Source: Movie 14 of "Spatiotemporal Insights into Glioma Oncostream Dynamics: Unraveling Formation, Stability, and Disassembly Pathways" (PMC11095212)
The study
The authors culture mouse glioma cells on laminin-coated glass-bottom dishes as a model of oncostreams (their name for multicellular structures of aligned, spindle-like cells found in gliomas), film them, and test how cell density, matrix, cytoskeletal, calcium, neurotransmitter and Rho GTPase treatments affect cell organisation and movement.

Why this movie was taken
It is listed as the untreated control for the Rho-Activator I experiment; no drug is added. The cells are NPA glioma cells (NRAS-G12V, p53 knockdown, ATRX knockdown) from a Sleeping Beauty mouse tumour model. Green is GFP expressed by the tumour cells; it marks the cells and is not an activity sensor. Single panel, laser scanning confocal, 20x lens. The methods for the Rho experiments give one image every 5 min and a field of 425.10 x 425.10 µm (0.415 µm per pixel); the movie list says about 16 h. No clock, scale bar or label is visible in the two frames seen, so the match to the untreated condition rests on the file caption.

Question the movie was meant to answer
How are untreated glioma cells arranged, and how do they move and change over the recording, for comparison with cells given Rho-Activator I?

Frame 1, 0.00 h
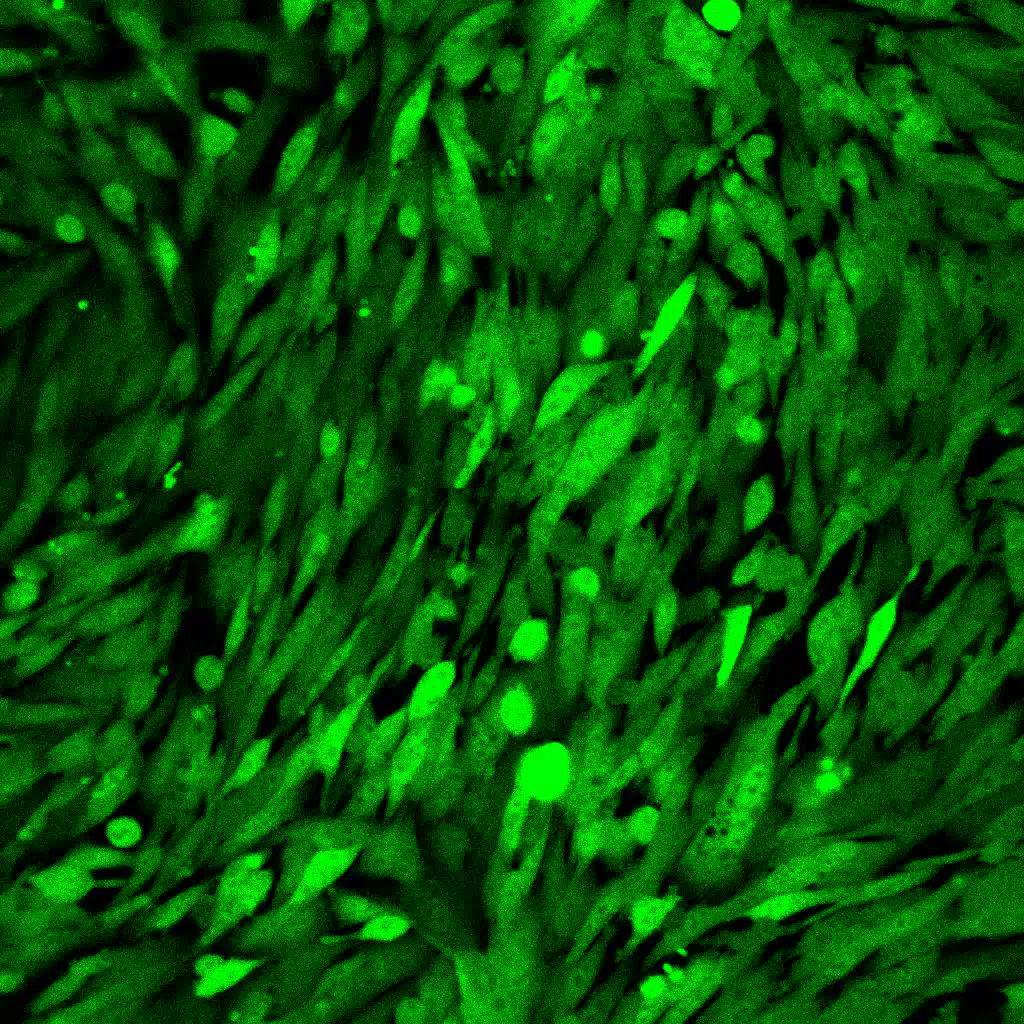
These mouse glioma cells have packed into a nearly confluent sheet on laminin, where neighbours line up side by side as spindles, the arrangement that resembles an oncostream. Each cell probably grips laminin through integrins and moves along its long axis by actin protrusion and actomyosin contraction. Rho GTPases tune both, with RhoA driving contractility and adhesion in many cell types. Crowding can align elongated cells without any shared chemical cue, because a spindle packs and slides most easily parallel to its neighbours. This untreated culture supplies the baseline of order and movement against which forced Rho activation is to be judged.

At the start, alignment is already established but local: most cells through the middle share one oblique axis, while other groups lie at a different angle, and orientation becomes mixed where these domains meet. Narrow cell-free gaps remain, leaving some room to move. GFP differs widely between cells, reflecting expression level and cell thickness rather than activity. Scattered rounded, bright cells may be entering division, detaching or dying; small clusters of bright fragments suggest that a few have died. A single frame shows a shared axis, but cannot show whether neighbours travel the same way along it.

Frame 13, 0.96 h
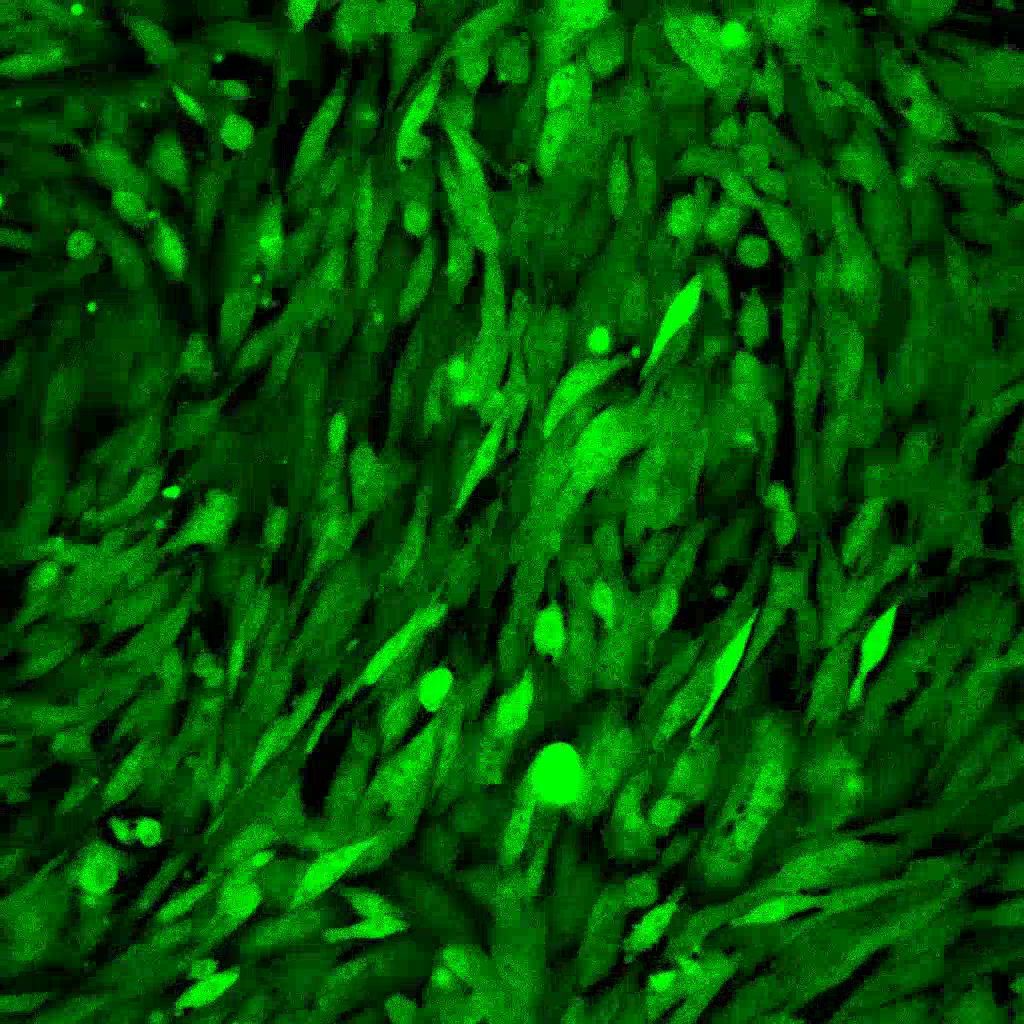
The sheet keeps its oblique order while individual cells slide along it, and they do not all go the same way. In the aligned central region, one bright spindle stretches and advances toward one end of the shared axis, leaving a gap behind it, while another extends a thin process the opposite way. This hints at two-way traffic rather than a flock; glioma explants show such streams, with aligned cells moving in opposite directions (PMC9232499). A third spindle shortens and briefly broadens, consistent with protrusion and contraction alternating as cells grip and release laminin.

The population is also trying to divide. The rounded cell near the lower-left edge stays spherical until about 0.24 h, elongates at 0.32 h and pinches into two unequal bodies by 0.4-0.5 h, so it was very probably in mitosis; the two stay pressed together and do not spread. A central pair of rounded cells regains tapered shapes, perhaps daughters re-adhering after an earlier division, and a neighbouring spindle rounds up, possibly entering mitosis. Some of the rounded cells are therefore cycling, but the largest, brightest one stays round and unresolved.

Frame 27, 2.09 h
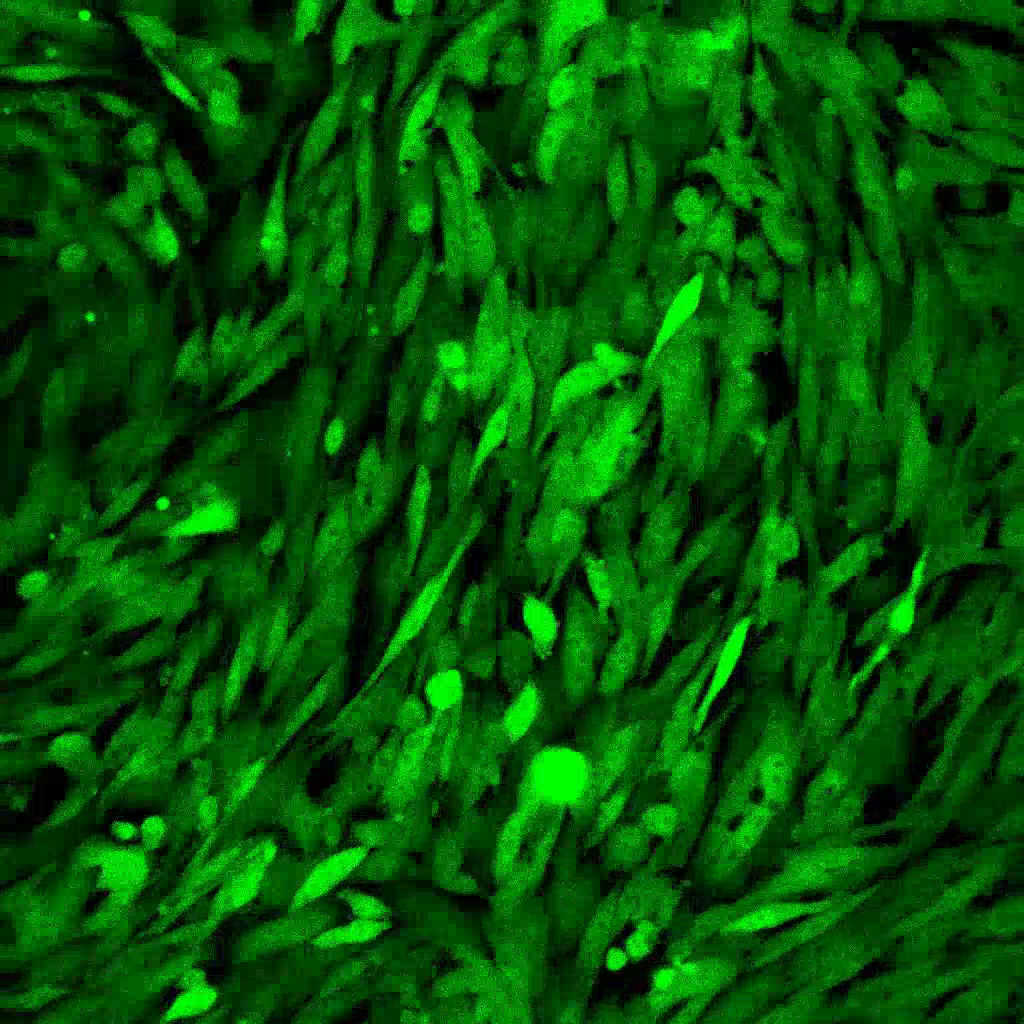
The sheet keeps its axis while single spindles crawl through it in steps. On the right, a bright spindle stays compact until about 1.7 h, then stretches into a fine leading process and a thin tail as its body shifts forward. A left-of-centre spindle lengthens the same way, its tip gaining roughly 35–40 µm along the axis. Actin protrusion probably extends the front before actomyosin contraction brings up body and tail. Other bright spindles barely move, so motility is uneven. Near the left-of-centre spindle, the long gap shrinks as neighbours fill it.

Rounded cells diverge. Several in the upper sheet flatten late in the interval, probably regaining adhesion. In the lower sheet, a tapered cell swells into a ball at its lower tip from about 1.77 h and by 2.09 h has drawn up into two or three round bodies in a dark gap. Strong cortical contraction of a cell losing its grip would do this; early apoptotic blebbing is possible. The largest round cell remains unchanged after two hours, making ordinary mitosis less likely. The central pair has become compact and ragged rather than spreading, which weakens my daughter-cell reading.

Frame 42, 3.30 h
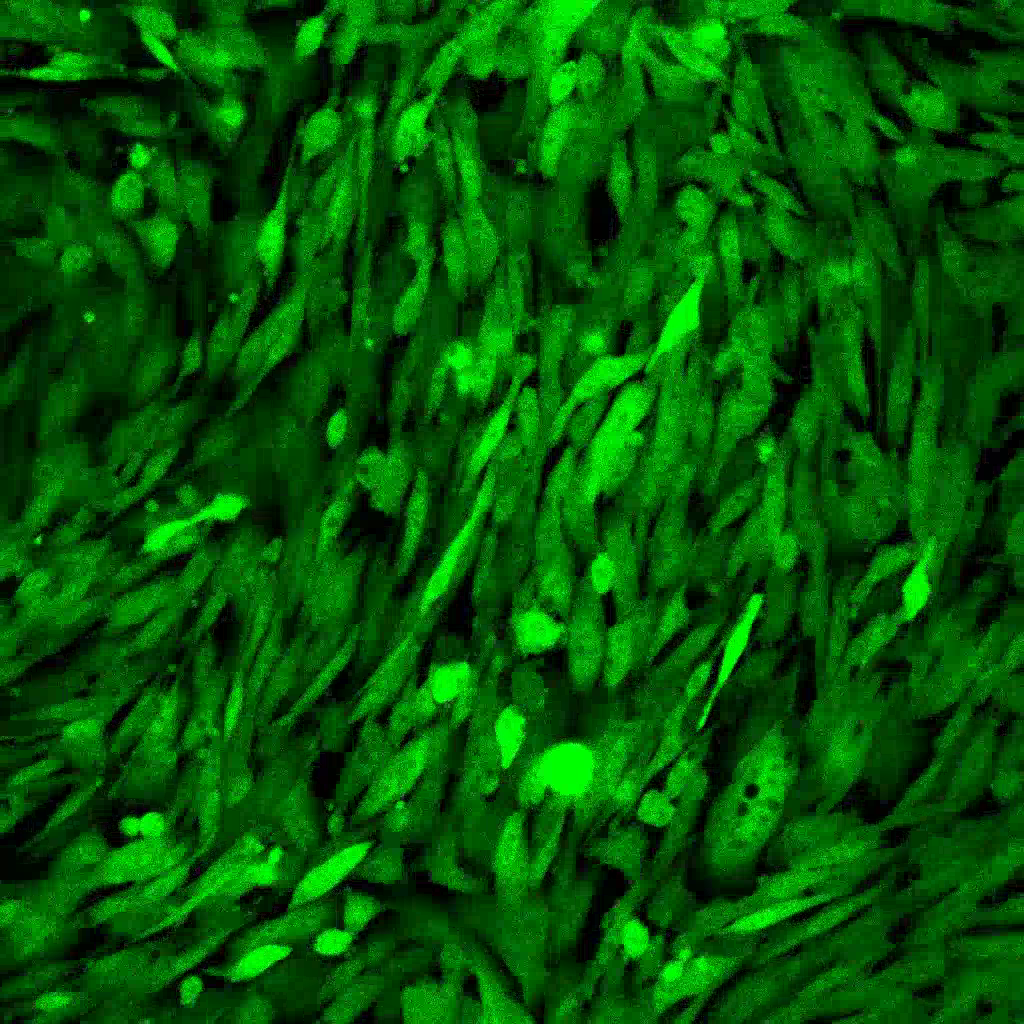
The sheet keeps its order while individual cells finish crawling steps by letting go at one end. The left-of-centre spindle loses its long lower process, mostly by about 2.7 h, and its body moves roughly 25–30 µm up the shared axis. That process was therefore either a trailing tail or an abandoned protrusion. Loss of laminin grip plus actomyosin contraction probably pulled it in. The right-hand spindle likewise loses its tail and bunches up. Near the lower-left edge, a compact cell elongates and travels about 30 µm, whereas the slender spindle right of centre barely shifts, so motility remains uneven.

The round bodies in the lower sheet recover cohesion: by about 2.4 h one has a process again, and from about 2.9 h they form a single bright, knobbly cell. Reversible contraction therefore explains them better than apoptotic fragmentation. Neighbours crawl into the gap around it while small gaps open elsewhere. One central cell broadens and sends out a short process, which partly revives re-adhesion as an explanation; a neighbouring tapered cell rounds by about 2.5–2.7 h, through mitotic entry, detachment or stress. The largest round cell is still unchanged.

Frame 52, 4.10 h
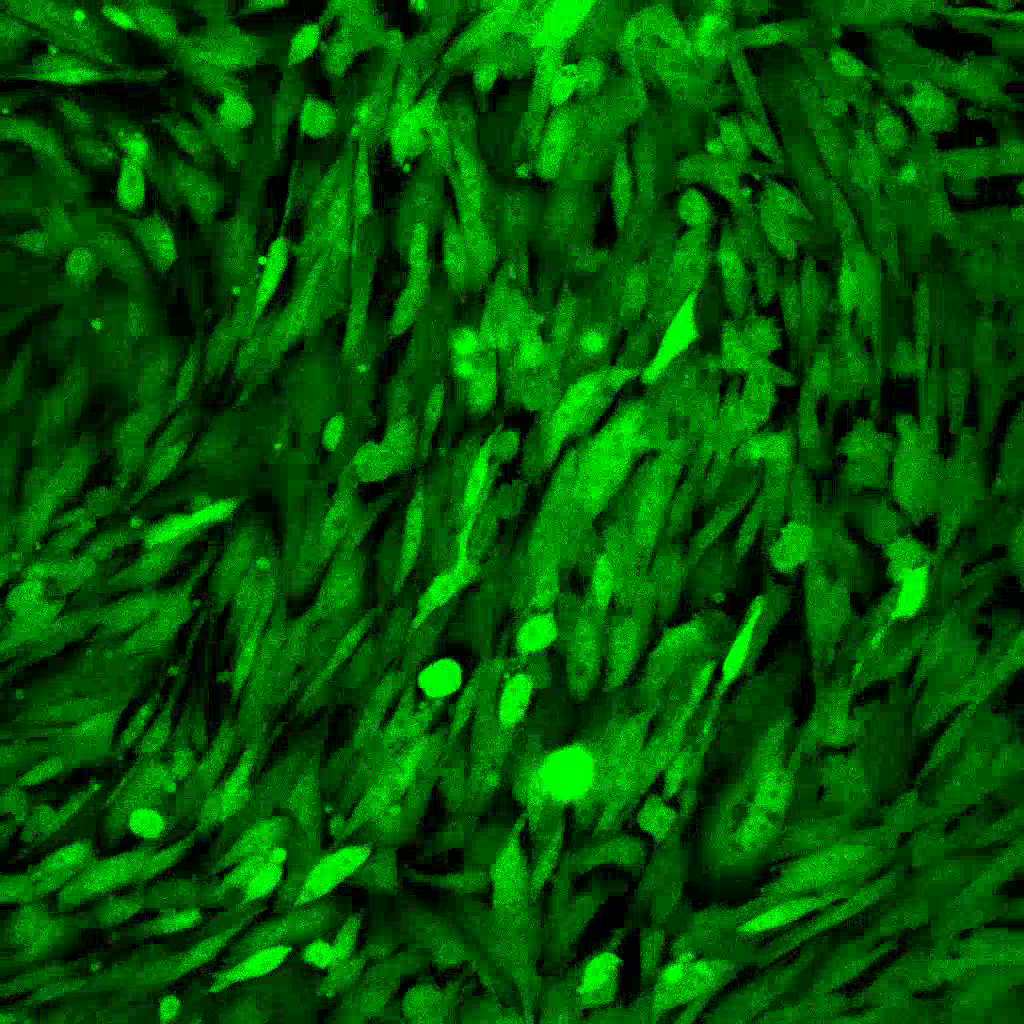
Cells switch between gripping laminin and rounding up, and one probable division fails. Near the lower-left edge, the two bodies formed at about 0.5 h have stayed joined by a narrow waist; at 3.46 h the waist vanishes, and by about 3.6 h they are one smooth round cell with roughly their combined area. The cleavage furrow has probably regressed, which would leave a binucleate cell, although one body sliding over the other cannot be fully excluded. In other cells, furrow regression produces tetraploidy (PMC9688779).

Left of the largest round cell, a rounded cell appears to flatten by 3.46 h. A compact body is seen there at 3.70 h, and by 3.86 h it is a smooth, bright sphere. Speed and smoothness suggest mitotic entry, in which RhoA-driven cortical tension rounds many cell types, but a neighbour may have replaced it. The adjacent tapered cell loses its points and shifts about 15 µm along the axis, with small bleb-like bodies at its upper end from about 3.6 h; cortical contraction or early death could explain these. Nearby gaps open and close as neighbours repack. The largest round cell remains unchanged.

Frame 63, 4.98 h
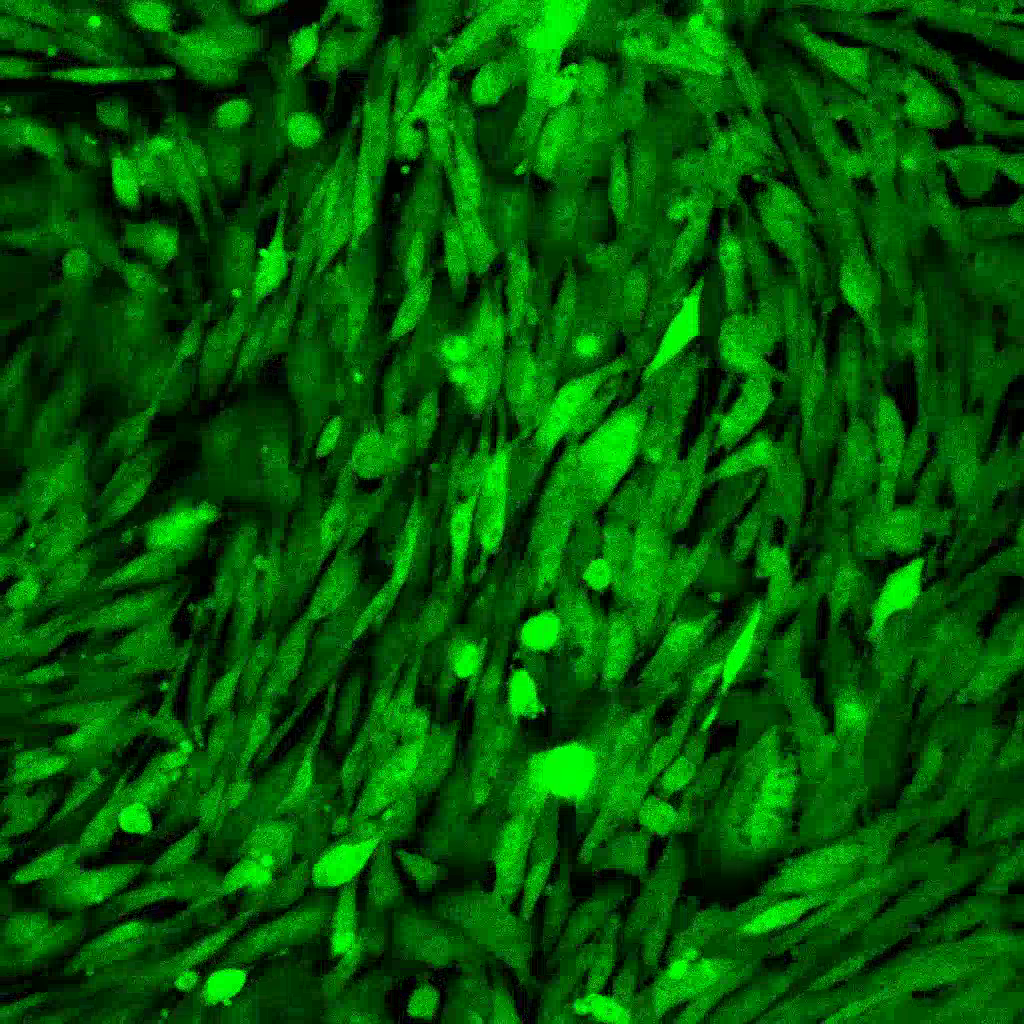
The sheet keeps its axis while cells cycle between rounding and spreading. The smooth sphere suspected of entering mitosis elongates along the axis from 4.18 to 4.42 h, and from about 4.5 h a smaller bright body sits at its upper end while a dimmer oval body lies at its lower end, seemingly tied to it by a fine strand until about 4.7 h. The dimmer body then broadens and merges into the sheet by about 5 h. That supports division, with a second daughter re-spreading first, but its unequal brightness means it could instead be a neighbour uncovered as the sphere shrank.

The left-of-centre spindle broadens by 4.5 h, then resolves into two parallel spindles by 4.82–4.98 h. Overlapping neighbours sliding apart fits better than division, since no full rounding precedes it.

A rounded cell above the slender right-hand spindle flattens by about 4.4 h, probably rebuilding laminin adhesions, while a small central spindle and one near the lower-left edge round up. The central tapered cell stays ragged and changes outline repeatedly, suggesting cortical blebbing or stress. The largest round cell persists.

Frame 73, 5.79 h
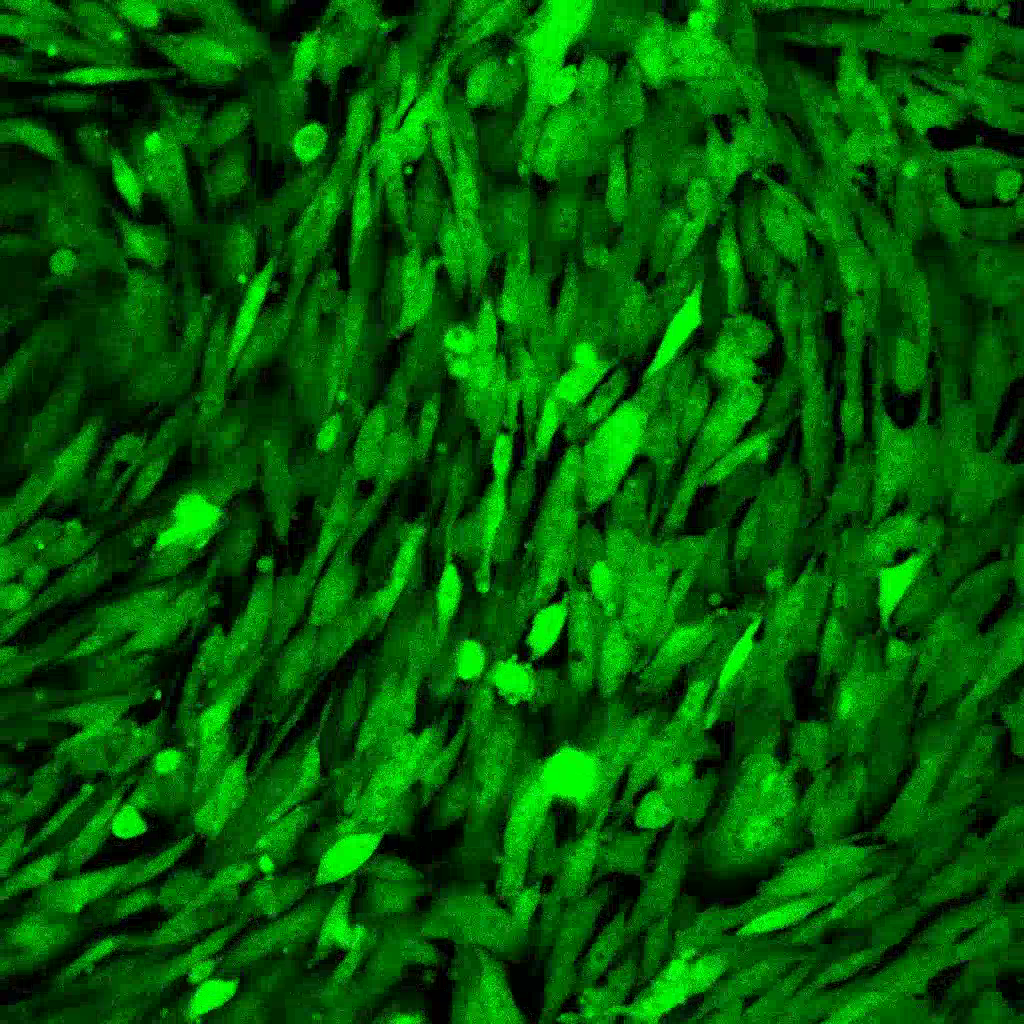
Single cells switch between compact and spindle shapes while the sheet keeps its axis. The two spindles that separated left of centre now behave independently, supporting sliding neighbours. The left one shortens to a blunt oval by about 5.4 h, slides roughly 30 µm down the axis, and tapers again by 5.79 h. The other becomes slender, with a long process ending in a small swelling, probably an adhesion-tethered tail or a new protrusion.

In the lower-central cluster, the upper round cell stretches into a short spindle without dividing visibly, so rounding here can be reversible and need not mean mitosis. Its ragged neighbour sprouts points by 5.15 h, then draws them in and becomes a lumpy ball by about 5.6 h, consistent with cortical contraction or stress. In the upper left, a knobbly cell smooths into a spindle and shifts along the axis, so rough outlines do not always signal death.

The largest round cell persists; gaps still open and close around it.

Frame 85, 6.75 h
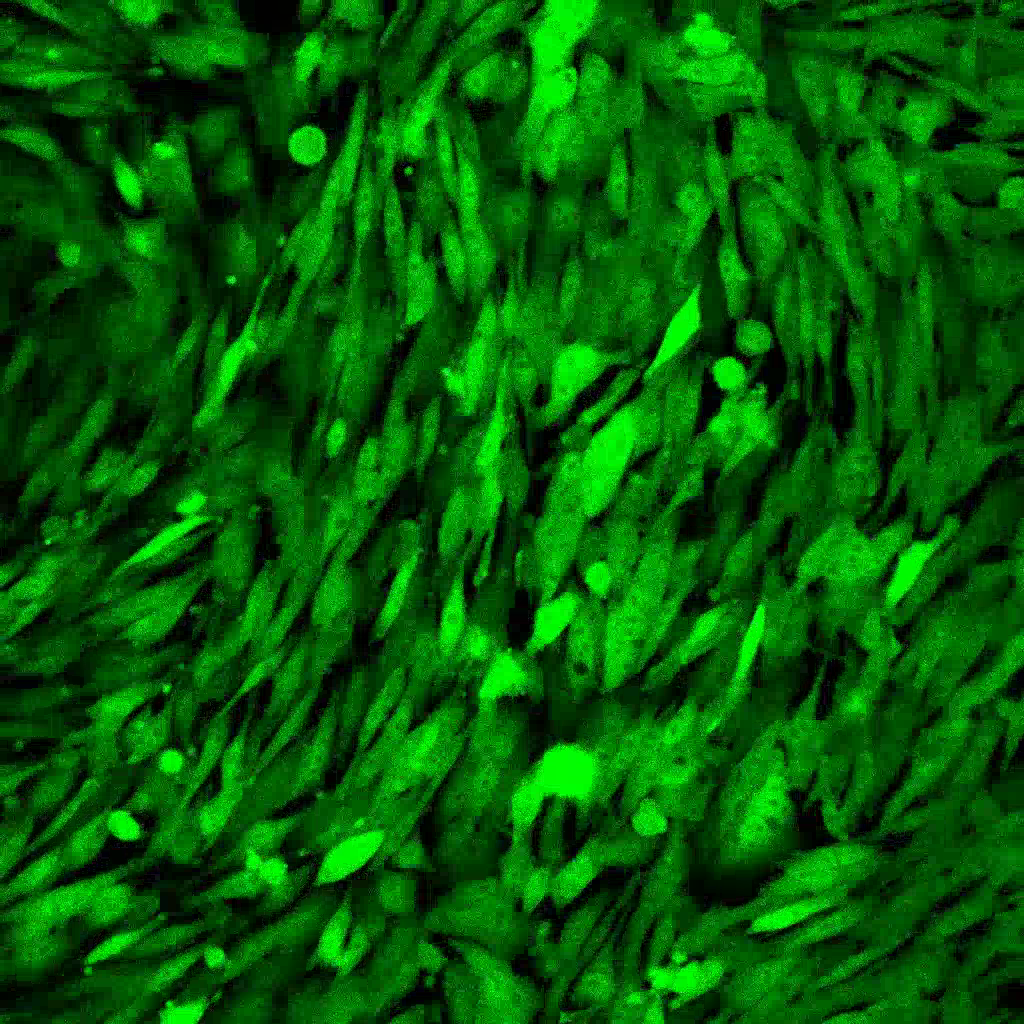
Cells keep moving between rounded and spread states, and adhesion loss is clustered on the upper right, where two knobbly bodies become smooth, separate spheres by about 6.4-6.6 h. Cortical actomyosin tension probably drives this as laminin grip weakens. They could be sister cells, but no earlier sphere or cleavage is visible, so neighbours rounding together fits as well. The cell below pulls in its points and turns lumpy while a gap opens alongside, suggesting shared stress or lost traction.

In the lower-central cluster, the ragged ball broadens into a blunt triangle, so its contraction was at least partly reversible and need not have meant death. Its round neighbour shrinks and dims, perhaps by flattening or leaving the focal plane.

Crawling continues: an upper-left spindle slides roughly 20-25 µm down the axis, and the slender central spindle draws in its swollen-ended process by about 6.2 h, then has a long, thin process on the same side again by 6.67-6.75 h. The process therefore probably probes and withdraws repeatedly, rather than being simply a trailing tail. Near the lower left, a cluster of small bodies emerges, possibly apoptotic. The largest round cell persists.

